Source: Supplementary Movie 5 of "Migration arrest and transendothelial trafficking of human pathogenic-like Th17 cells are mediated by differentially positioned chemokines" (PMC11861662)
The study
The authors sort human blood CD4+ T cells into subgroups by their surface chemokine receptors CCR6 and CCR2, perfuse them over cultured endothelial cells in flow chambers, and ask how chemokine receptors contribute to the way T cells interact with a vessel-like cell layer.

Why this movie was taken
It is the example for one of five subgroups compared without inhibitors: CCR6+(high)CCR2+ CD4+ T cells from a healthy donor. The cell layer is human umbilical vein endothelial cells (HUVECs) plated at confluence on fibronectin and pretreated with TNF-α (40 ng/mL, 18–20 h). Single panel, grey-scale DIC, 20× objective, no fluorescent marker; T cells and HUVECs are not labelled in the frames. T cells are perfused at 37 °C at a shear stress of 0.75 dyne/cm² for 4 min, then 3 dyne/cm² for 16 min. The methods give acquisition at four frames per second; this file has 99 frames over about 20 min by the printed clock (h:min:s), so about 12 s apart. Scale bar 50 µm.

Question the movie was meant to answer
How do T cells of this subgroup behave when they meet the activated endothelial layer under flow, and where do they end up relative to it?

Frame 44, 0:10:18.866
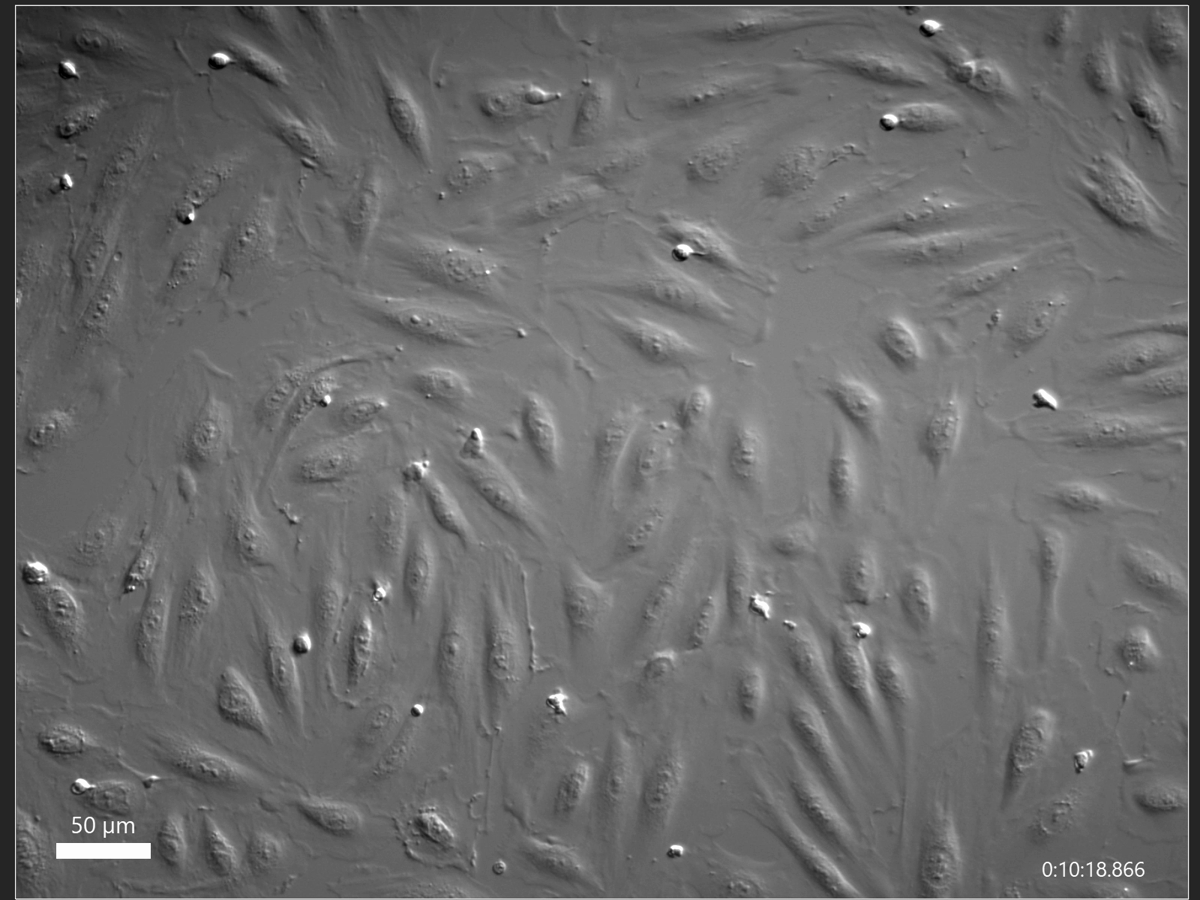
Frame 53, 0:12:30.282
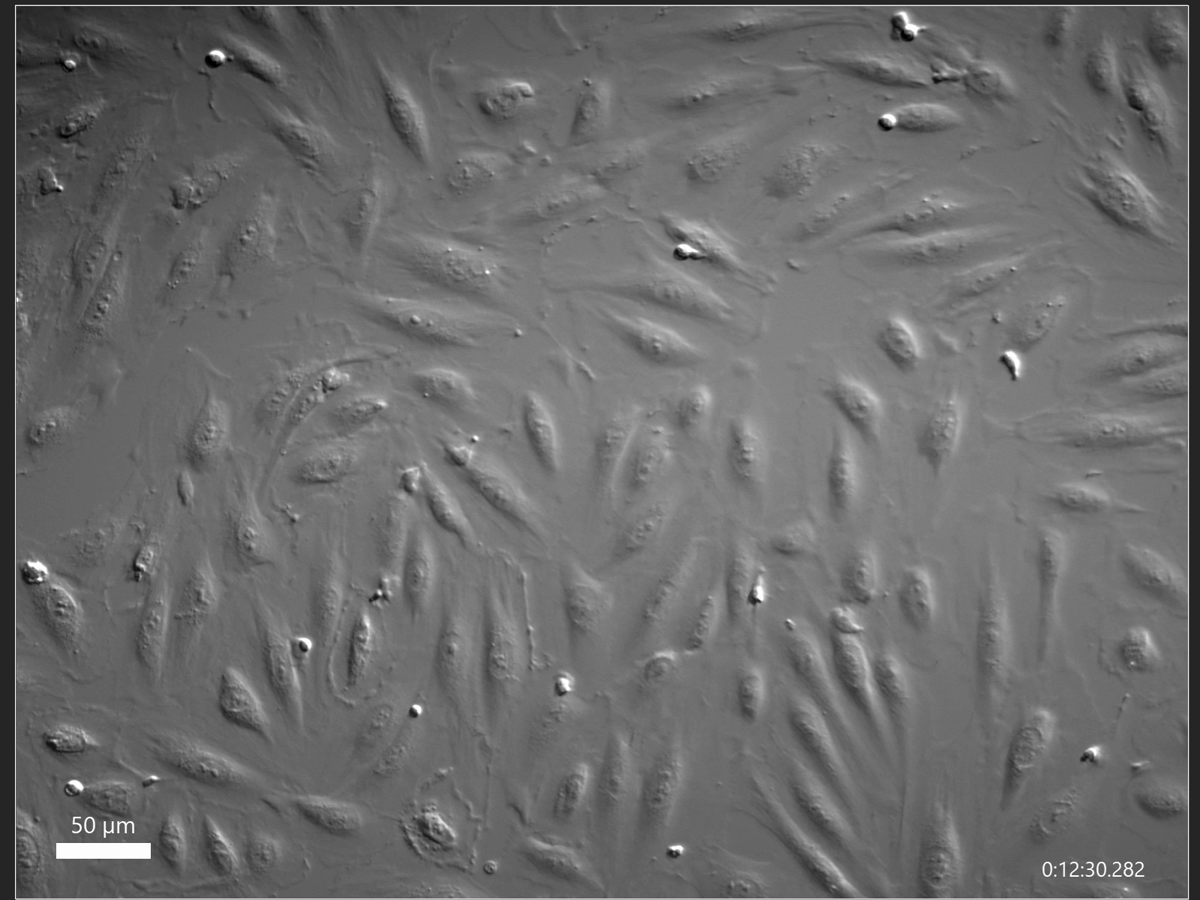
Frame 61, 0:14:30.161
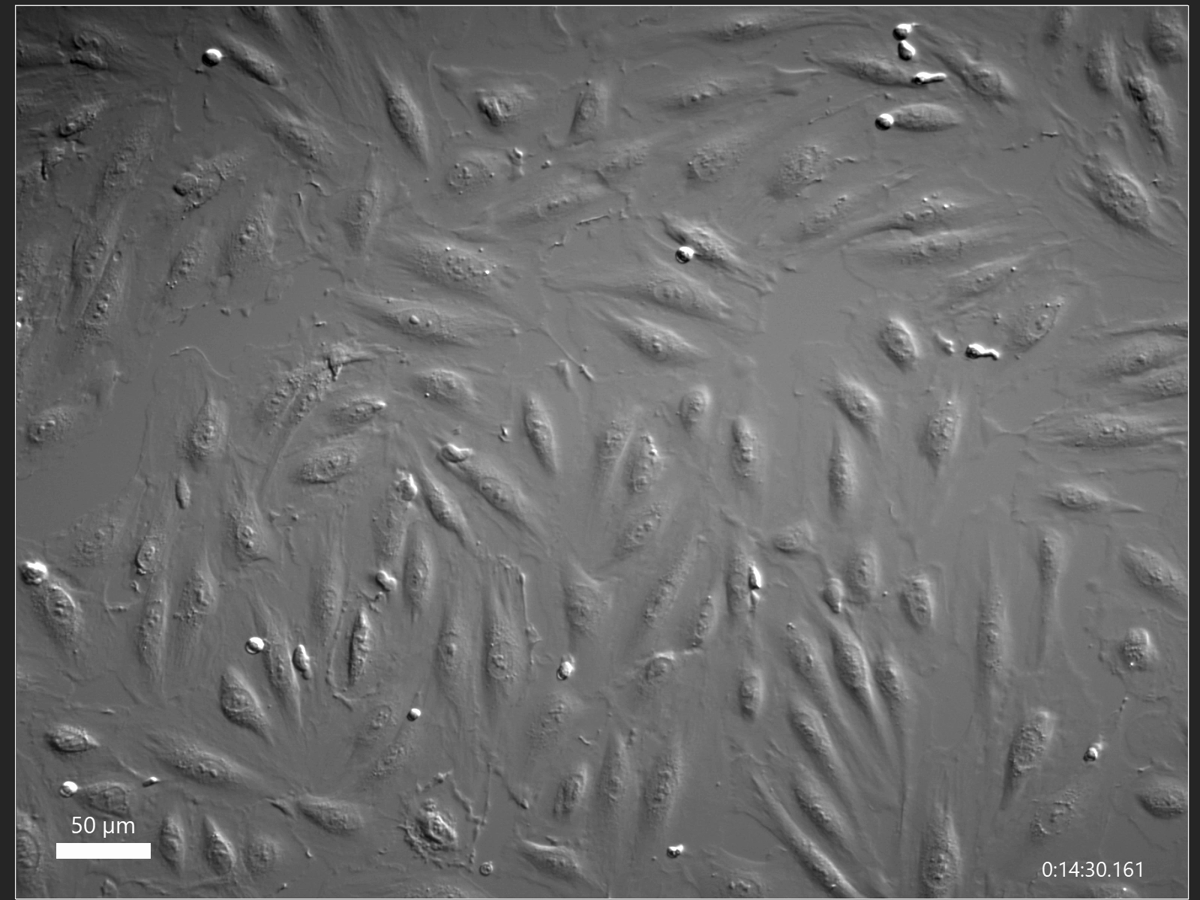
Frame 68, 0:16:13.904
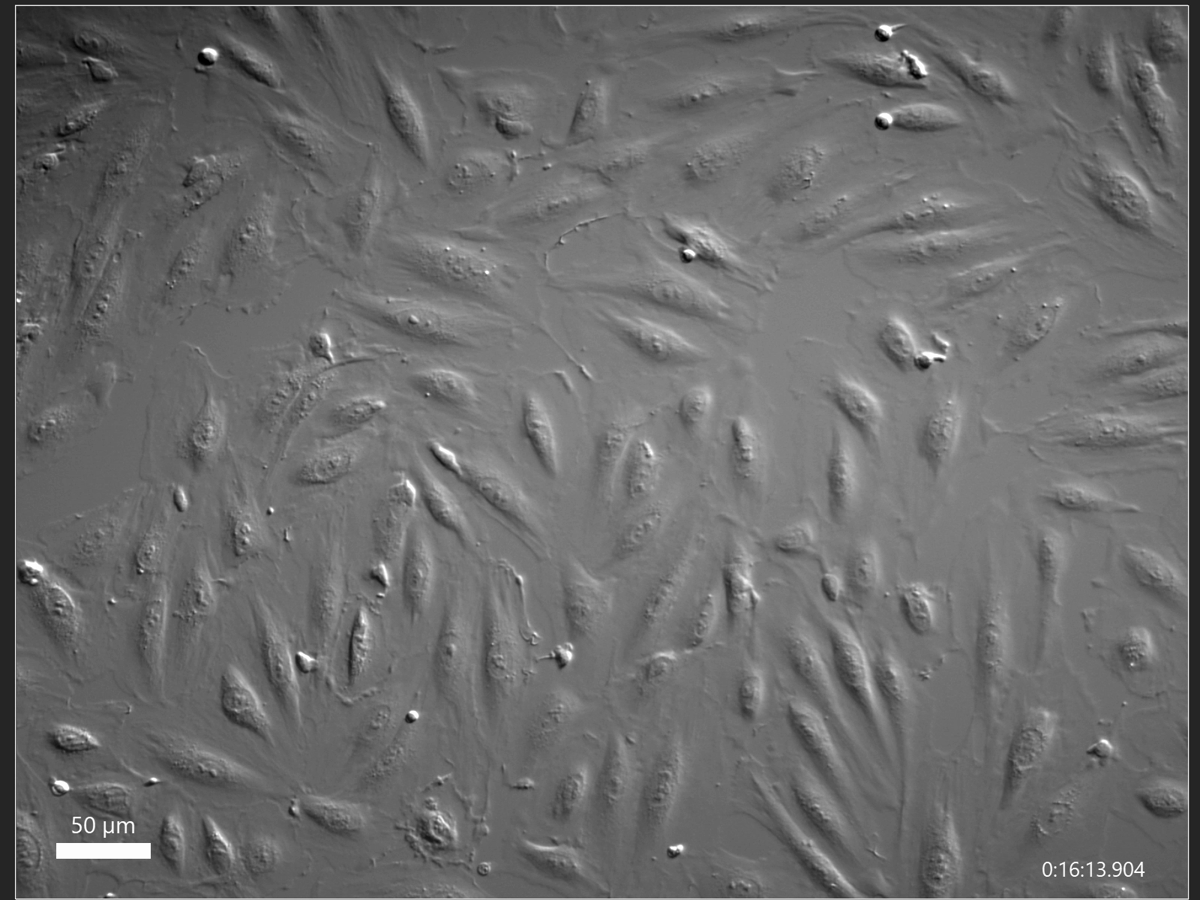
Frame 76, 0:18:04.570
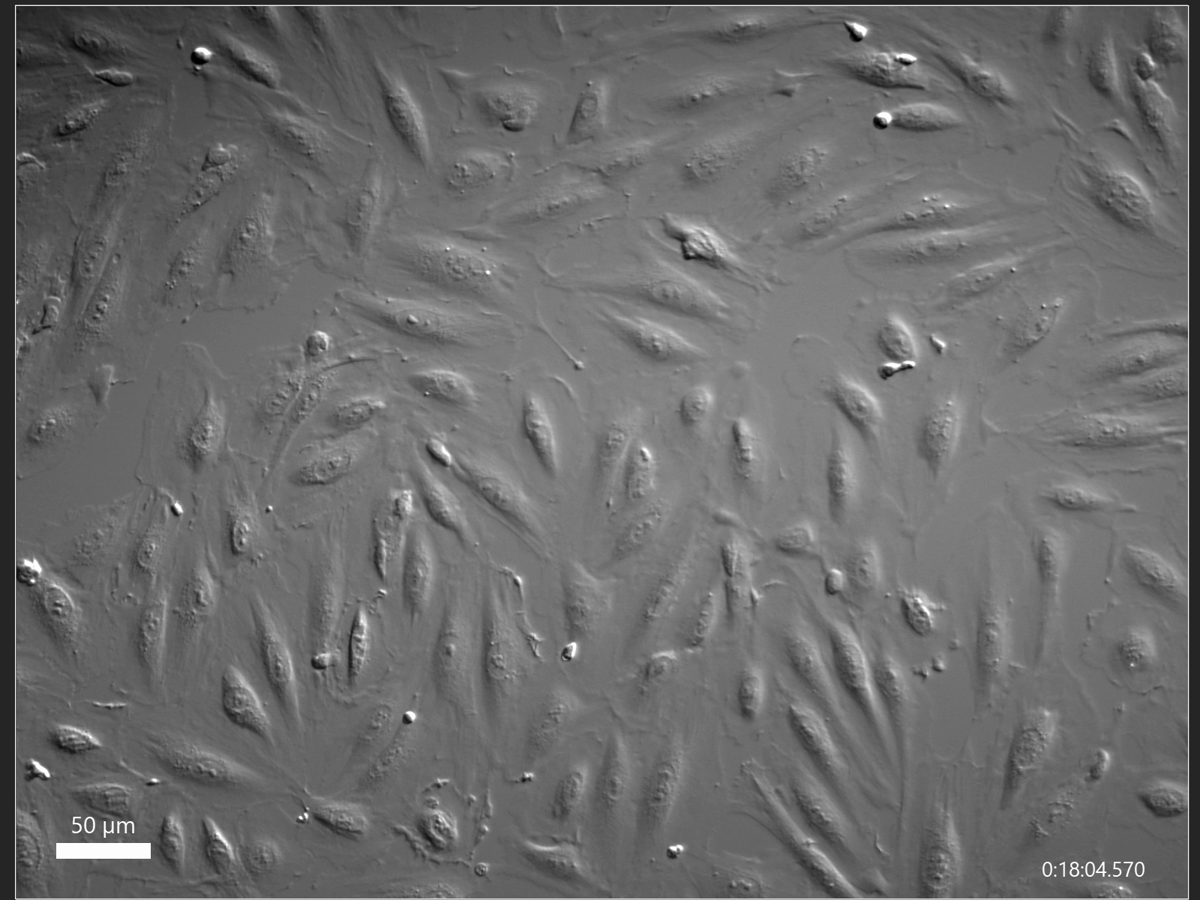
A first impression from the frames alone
The re-brightening of the first dimmed T cell coincides with contact by a tailed neighbour, and the two then move downstream together. The T cell that was wholly dim by 5:08 regains bright relief from about 13:00. This is when a slowly creeping round T cell with a trailing tail reaches it. From about 14:30 to 18:46 both shift downstream by similar amounts (roughly 20 µm by eye), and they separate or change shape only as the tail shortens and the bright rod fades again. Seen: the timing, the tail pointing toward the rod, and the parallel shift. Inference: the tail may be a membrane tether or a T cell-T cell adhesion that lifts or drags a flattened or partly crossed cell back toward the lumen. If the cell had truly crossed, this would be reverse migration linked to homotypic contact. If it was flattened on top, it shows that dimming does not by itself mean crossing.

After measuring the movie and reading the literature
Darkened T cell re-brightens before any neighbour touches
One T cell lost its bright outline, crept along the outline of an endothelial cell for about seven and a half minutes and then turned bright again while its nearest visible neighbours, including the tailed one thought to have pulled it out, were about 28 micrometres or more away.

The contact test came out against the claim: in the one cell at issue, re-brightening happened with no neighbour touching it (0 of 1). Full-rate tracking and depth imaging, which the tether and reverse-migration ideas need, could not be run.

The site holds three T cells. Cell A fades by about frame 22 but can be followed as a low-relief body along one endothelial cell until it slides out at the left edge and rounds up at frames 54-55. Its DIC relief runs from 241 (frame 12) to 129 (frame 22), 116 (frame 50) and 243 (frame 55). A slight focus shift occurs around then, but patches of comparable relief change by a median of 1%.

Cell B is round and tailed. At A's re-brightening its centre is about 28 µm from A's, more than two T-cell diameters, and its tail points upstream. It had passed right beside A at frames 24-28, and A stayed dim for about six more minutes. From frame 61 to 69 both shift downstream by similar amounts (8 and 11 µm), as the reader noticed; by frame 79 the totals are 13.5 and 32 µm and only A has moved sideways. Cell C enters from the image edge and touches B at about frames 47-54; it was probably merged with A by the reader. C reaches A only at frames 64-67, after A is bright.

Some evidence leans the other way. C gains relief beside B, and one Movie 8 cell recovers relief as it nears a bright cell. In both, the neighbour overlaps the measurement. I therefore claim nothing general about contact; only that it does not explain A.

What is seen is one dim-then-bright cell. Why, and at what depth, is untested. It may have crept beneath the endothelial cell and emerged; the nucleus looks displaced during passage, but that was not measured. Or it lay flattened on top. The paper counts cells that 'went underneath through stepwise darkening'; Fig. 4 plots counts only, and the passages read and the peer review search show nothing on cells that return.

The nearest paper opened, PMC5431648, reports T cells crossing blood endothelium in both directions in transwells; PMC4657048 describes minutes-long stays beneath endothelium. What is left is a modest caution about brightness-based scoring from one clear cell, with frequency unknown because the automatic search was insensitive.

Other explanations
1. B's tail tethers or drags A: 4%. For: similar downstream shift over frames 61-69. Against: 28 µm gap at onset, tail points away, later displacements differ.
2. C triggers A's re-brightening: 3%. For: C does join A. Against: over 2 min after A is bright.
3. Focus or illumination: 2%. For: sharpness rises over frames 54-61. Against: matched patches change by a median of 1% at frame 55.
4. Identity swap, a new cell landing: 4%. Against: frames 46-56 show one body sliding out.
5. A flattened on top, never crossed: about 45%, not excluded; compatible with the best explanation.
6. Contact brightens C rather than A (the reader's rod being C): cannot be excluded. For: C gains relief beside B. Against: B lies partly in the measuring disc, C enters cut by the image edge, and C was not the cell dim by 5:08.

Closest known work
Nearest opened: PMC5431648: T cells cross a blood endothelial line similarly in both directions in transwells; reverse transmigration into vessels is called relatively rare. Same possible process; differs in having no live single-cell view under flow.
PMC6527389 (opened): human CD4+ T cells on HUVEC under flow, tracked only until the phase-brightness change; same readout, no returning cells in the passages read.
PMC4657048 (opened): review; abluminal patrolling and 5-20 min between endothelium and basement membrane, compatible with A's dim phase.
PMC4504024 (abstract only): neutrophil reverse migration in mice. PMC8167051 (abstract only): neutrophils crawling beneath endothelium.
Left as new: one filmed dim-then-bright CCR6+CCR2+ CD4+ T cell, of unproven depth. No paper found describes a T cell pulled out by a neighbour.

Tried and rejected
An automatic search for newly bright blobs mostly returned endothelial detail, passing cells and threshold flicker. The strict version found A, late, at frame 60. Of ten other births viewed in Movie 5, 0 of 10 was a clear second case. In Movie 15 the first nine viewed were mainly endothelial false positives. The search is insensitive, so neither frequency nor absence is claimed. Focus drift was tested and rejected as the cause. Not run: measurement of the nucleus displacement, jitter test of the hand-placed positions, and a count of all darkened cells. The first script failed on an import and was rerun.

